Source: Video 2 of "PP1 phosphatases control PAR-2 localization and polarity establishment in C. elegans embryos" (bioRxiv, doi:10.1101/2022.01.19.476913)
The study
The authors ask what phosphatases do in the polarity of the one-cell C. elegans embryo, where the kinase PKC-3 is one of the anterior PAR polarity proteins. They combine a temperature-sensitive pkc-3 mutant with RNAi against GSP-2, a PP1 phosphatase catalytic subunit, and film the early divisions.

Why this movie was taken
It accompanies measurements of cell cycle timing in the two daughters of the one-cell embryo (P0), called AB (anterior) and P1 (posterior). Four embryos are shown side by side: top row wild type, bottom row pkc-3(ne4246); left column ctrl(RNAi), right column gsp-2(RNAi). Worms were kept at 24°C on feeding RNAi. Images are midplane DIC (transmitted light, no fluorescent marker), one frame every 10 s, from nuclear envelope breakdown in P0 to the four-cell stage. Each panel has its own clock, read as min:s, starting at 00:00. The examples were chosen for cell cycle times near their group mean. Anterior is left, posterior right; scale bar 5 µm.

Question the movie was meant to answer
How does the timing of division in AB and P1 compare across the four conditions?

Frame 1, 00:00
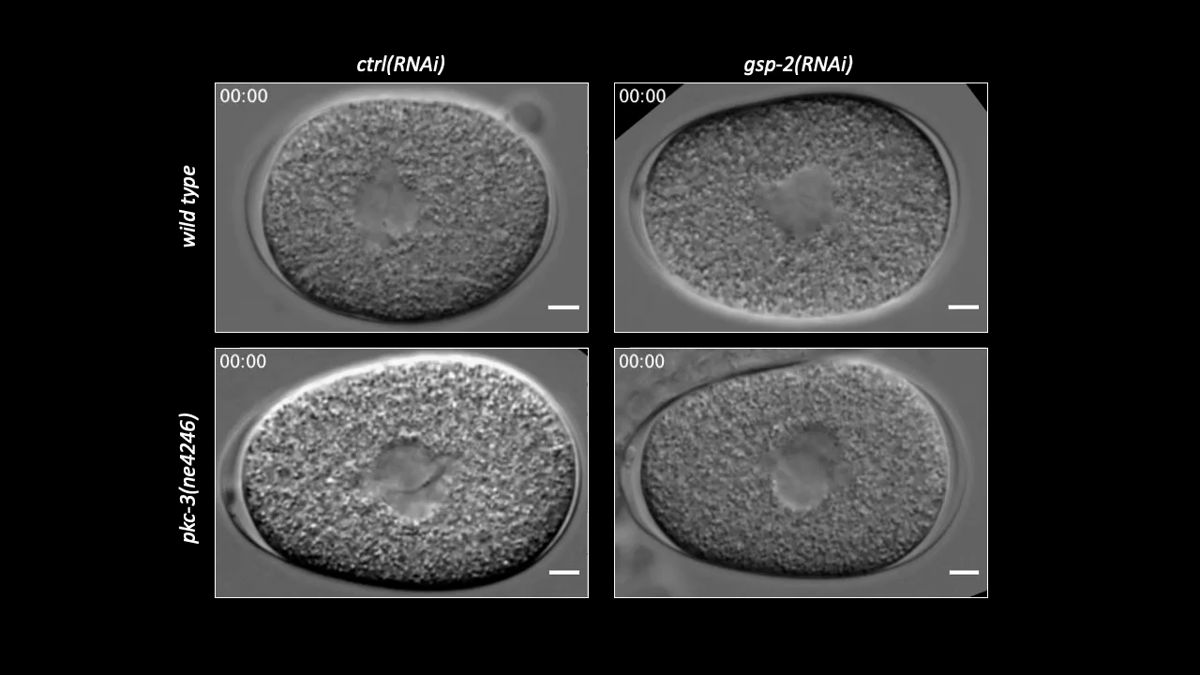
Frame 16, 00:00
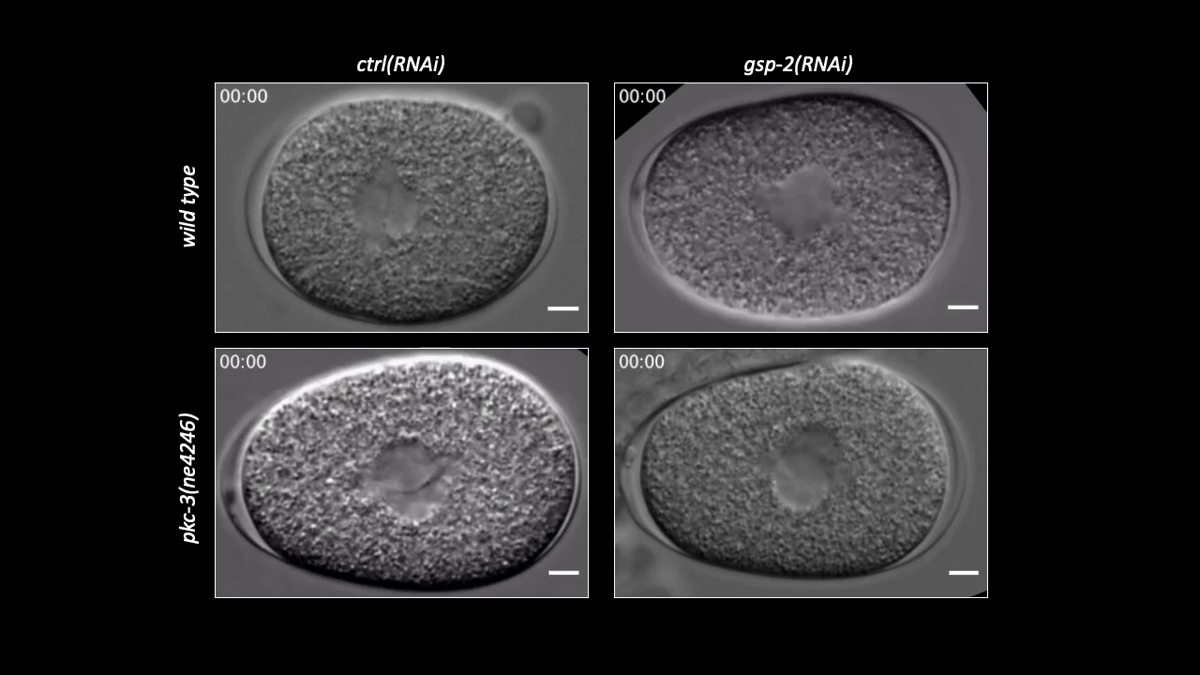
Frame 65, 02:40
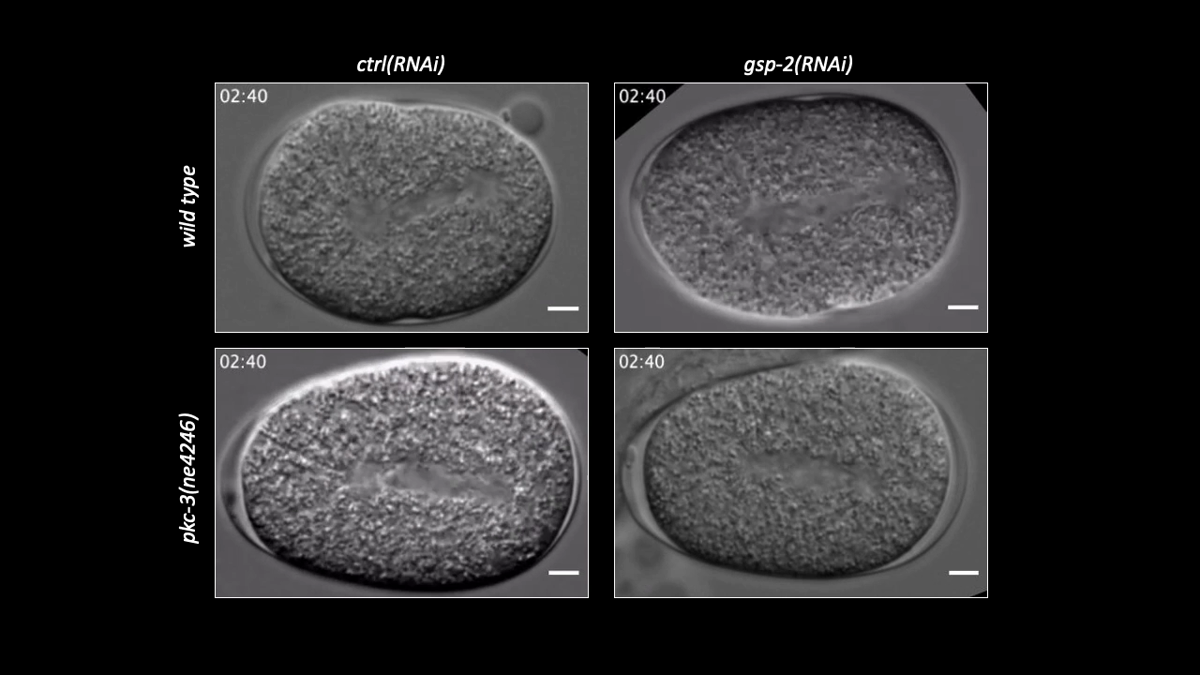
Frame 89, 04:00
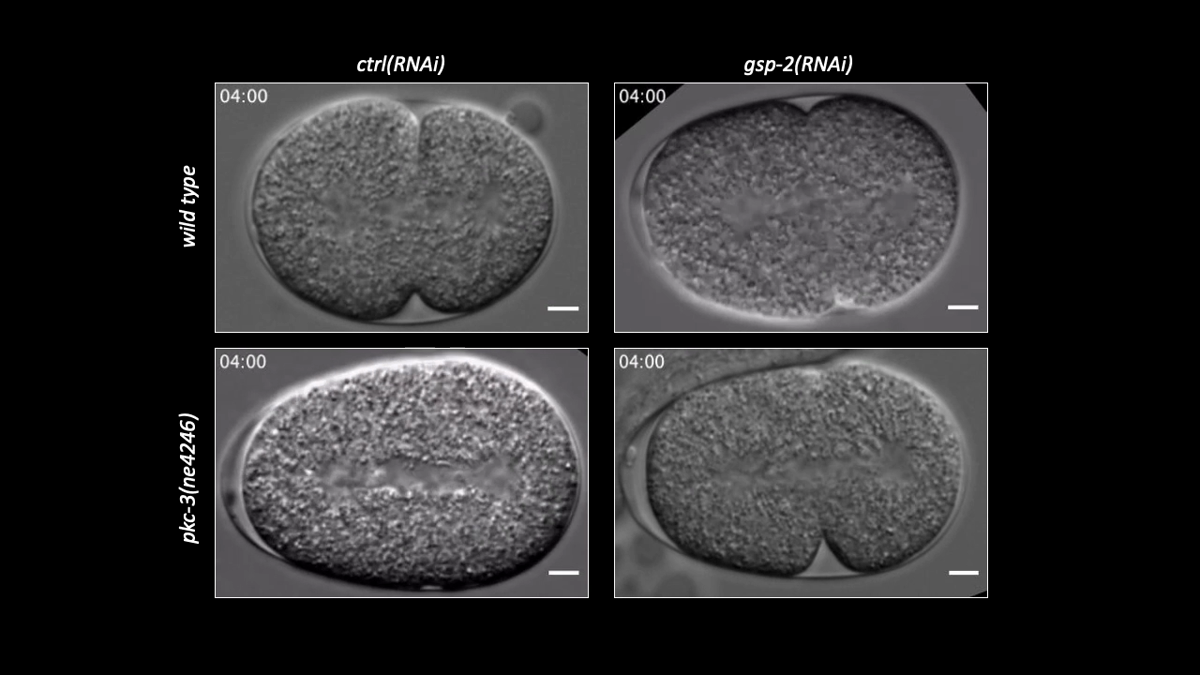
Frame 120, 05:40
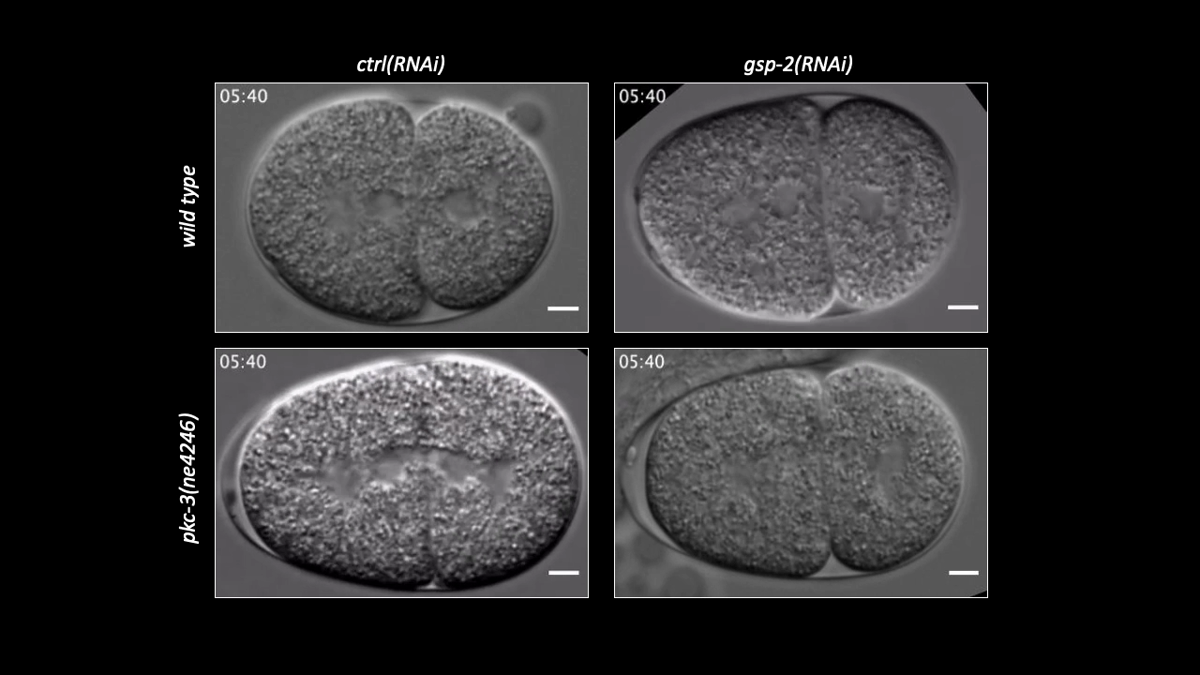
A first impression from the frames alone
A straight line runs from the anterior cortex toward the anterior spindle pole, possibly a membrane tether pulled inward by cortical force. At 02:40 a thin, straight, double-edged streak runs obliquely from the anterior-lateral cortex toward the anterior end of the tilted spindle. It is absent from the sampled images at 01:50 and 03:20 and from the other three embryos at 02:40. The notes do not mention it. In other C. elegans work, cortical dynein sites draw thin membrane invaginations toward spindle poles during spindle rocking, most clearly when the cortex is softened and more often at the posterior. An anterior one in a pkc-3 mutant would fit pulling sites, or a softer cortex, being redistributed toward the anterior. This is inference from essentially one image. Granules aligned along an astral microtubule bundle or a surface crease are alternatives.

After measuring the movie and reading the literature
A one-image streak, most likely aligned granules
In one 10-second image of a dividing mutant worm embryo, a dark line about 12 to 15 micrometres long runs from the front edge toward the spindle; one equally strong dark line was found in 1 of 5 comparison embryos, the wild type, so it is most likely a file of granules, although a pulled-in membrane tube cannot be excluded.

What decides between a membrane tube and a granule file is a membrane marker, and this transmitted-light movie has none. The cause is therefore untested; what follows concerns one line, in one image, of one embryo.

In anaphase of the one-cell C. elegans embryo, cortical force generators pull on astral microtubules and sometimes draw thin membrane tubes inward (PMC2924899). The first reader proposed such a tube at the anterior of a pkc-3 mutant.

The line is seen. At clock 02:40, in 1 of 35 sampled acquisitions, a dark file runs 12-15 µm from the anterior-lateral cortex, and its extension passes within 0.4 µm of the pole as I placed it by eye. A search over all cortex-anchored lines ranks it the strongest dark line of that embryo. It is no eggshell feature, since neighbouring images lack it. Texture randomised with matched spectrum and histogram did not reach its strength in 0 of 120 trials. This corrects an earlier, too strong surrogate that reached it in 2 of 60. So it is more than this texture gives by chance in a single image, though a chance maximum over 35 images is not excluded.

It is not special to the mutant. Among 210 embryo-images from six embryos, 2 reach this dark-line strength: this one and wild type at 04:40, also anterior and toward the aster. Scores just before and after rank 5th and 6th of 35, so persistence is not shown.

I judge a file of granules, by chance or along the aster, the most likely cause (about 72%): at high zoom it looks like blobs among parallel files, and wild type shows radial files. Aster guidance is inferred; a texture measure was inconclusive.

A membrane invagination remains possible (about 18%). Its length would be at or beyond the published maximum of 12 µm (mean 2.3 µm). No credible inward strand appears in 2 of 2 pkc-3; gfp::par-2 embryos, although PAR-2 often labels invaginations. That test had no positive control, and my line search misses most faint synthetic lines, so absence elsewhere is not shown.

The source preprint does not mention such a line in the passages found, nor in Fig. 1 or Fig. S1. The nearest paper I opened, PMC2924899, already reports invaginations in unperturbed embryos and front-back equality after par-3/nmy-2 RNAi. All that would be new is a pkc-3 example, which one unmarked image cannot establish.

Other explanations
1) Membrane invagination drawn inward by cortical force generators, about 18%. For: right phase, cortical origin, points at the pole, more than matched random texture; invaginations exist in unperturbed embryos and are equal front and back after par-3/nmy-2 RNAi. Against: published mean length 2.3 µm and maximum 12 µm even with weakened myosin, against 12-15 µm here; an equally strong line in wild type; no credible strand in 2 of 2 pkc-3; gfp::par-2 embryos, although PAR-2 often labels invaginations. No membrane marker here, so untested.
2) Astral microtubule bundle or organelle track seen directly, about 7%. Organelles move from periphery to centrosomes during centration; nothing here separates this from a granule file.
3) Eggshell or fixed optical crease, about 1%: absent at the same coordinates in neighbouring images.
4) Compression or frame blending, about 2%: stable through the three file frames of the acquisition.

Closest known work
PMC2924899 (passages opened; Redemann et al. 2010): membrane invaginations from cortex toward centrosomes in anaphase one-cell embryos; 3.4 per untreated embryo at the posterior, 42 after nmy-2(RNAi); no front-back difference in par-3/nmy-2 or par-2/nmy-2 RNAi. Same: stage, cortical origin, direction. Differs: membrane marker, mean 2.3 µm and 2.5 s; pkc-3 does not appear in the passages I read. Left as new: only an anterior event in a pkc-3 mutant, unproved. PMC5552355 (passages opened): organelle movement from periphery to centrosomes, in centration. PMC5053539 (opening of abstract only): PKC-3 phosphorylates LIN-5 to control spindle positioning.

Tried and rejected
Free-line search: streak not exceptional (-15.1 against a frame mean of -13.9, sd 1.2). Cortex-anchored search with automatic masks included eggshell and outside tissue; replaced by hand outlines. In a check the streak was again the top dark line of its embryo (-1.49) but below wild type at 04:10 (-1.61), so the ranking depends on the outline. Persistence suggested by strips failed the rank test. First random-texture surrogate rejected as too strong; the matched one goes against my first claim that random texture alone suffices. Radial texture used fixed hand-placed poles: inconclusive. Synthetic lines: low power. GFP strand search: top peaks 4.7 and 6.0 interior sd, medians 3.5 and 4.3; the two highest in each embryo show no strand by eye; no positive control.

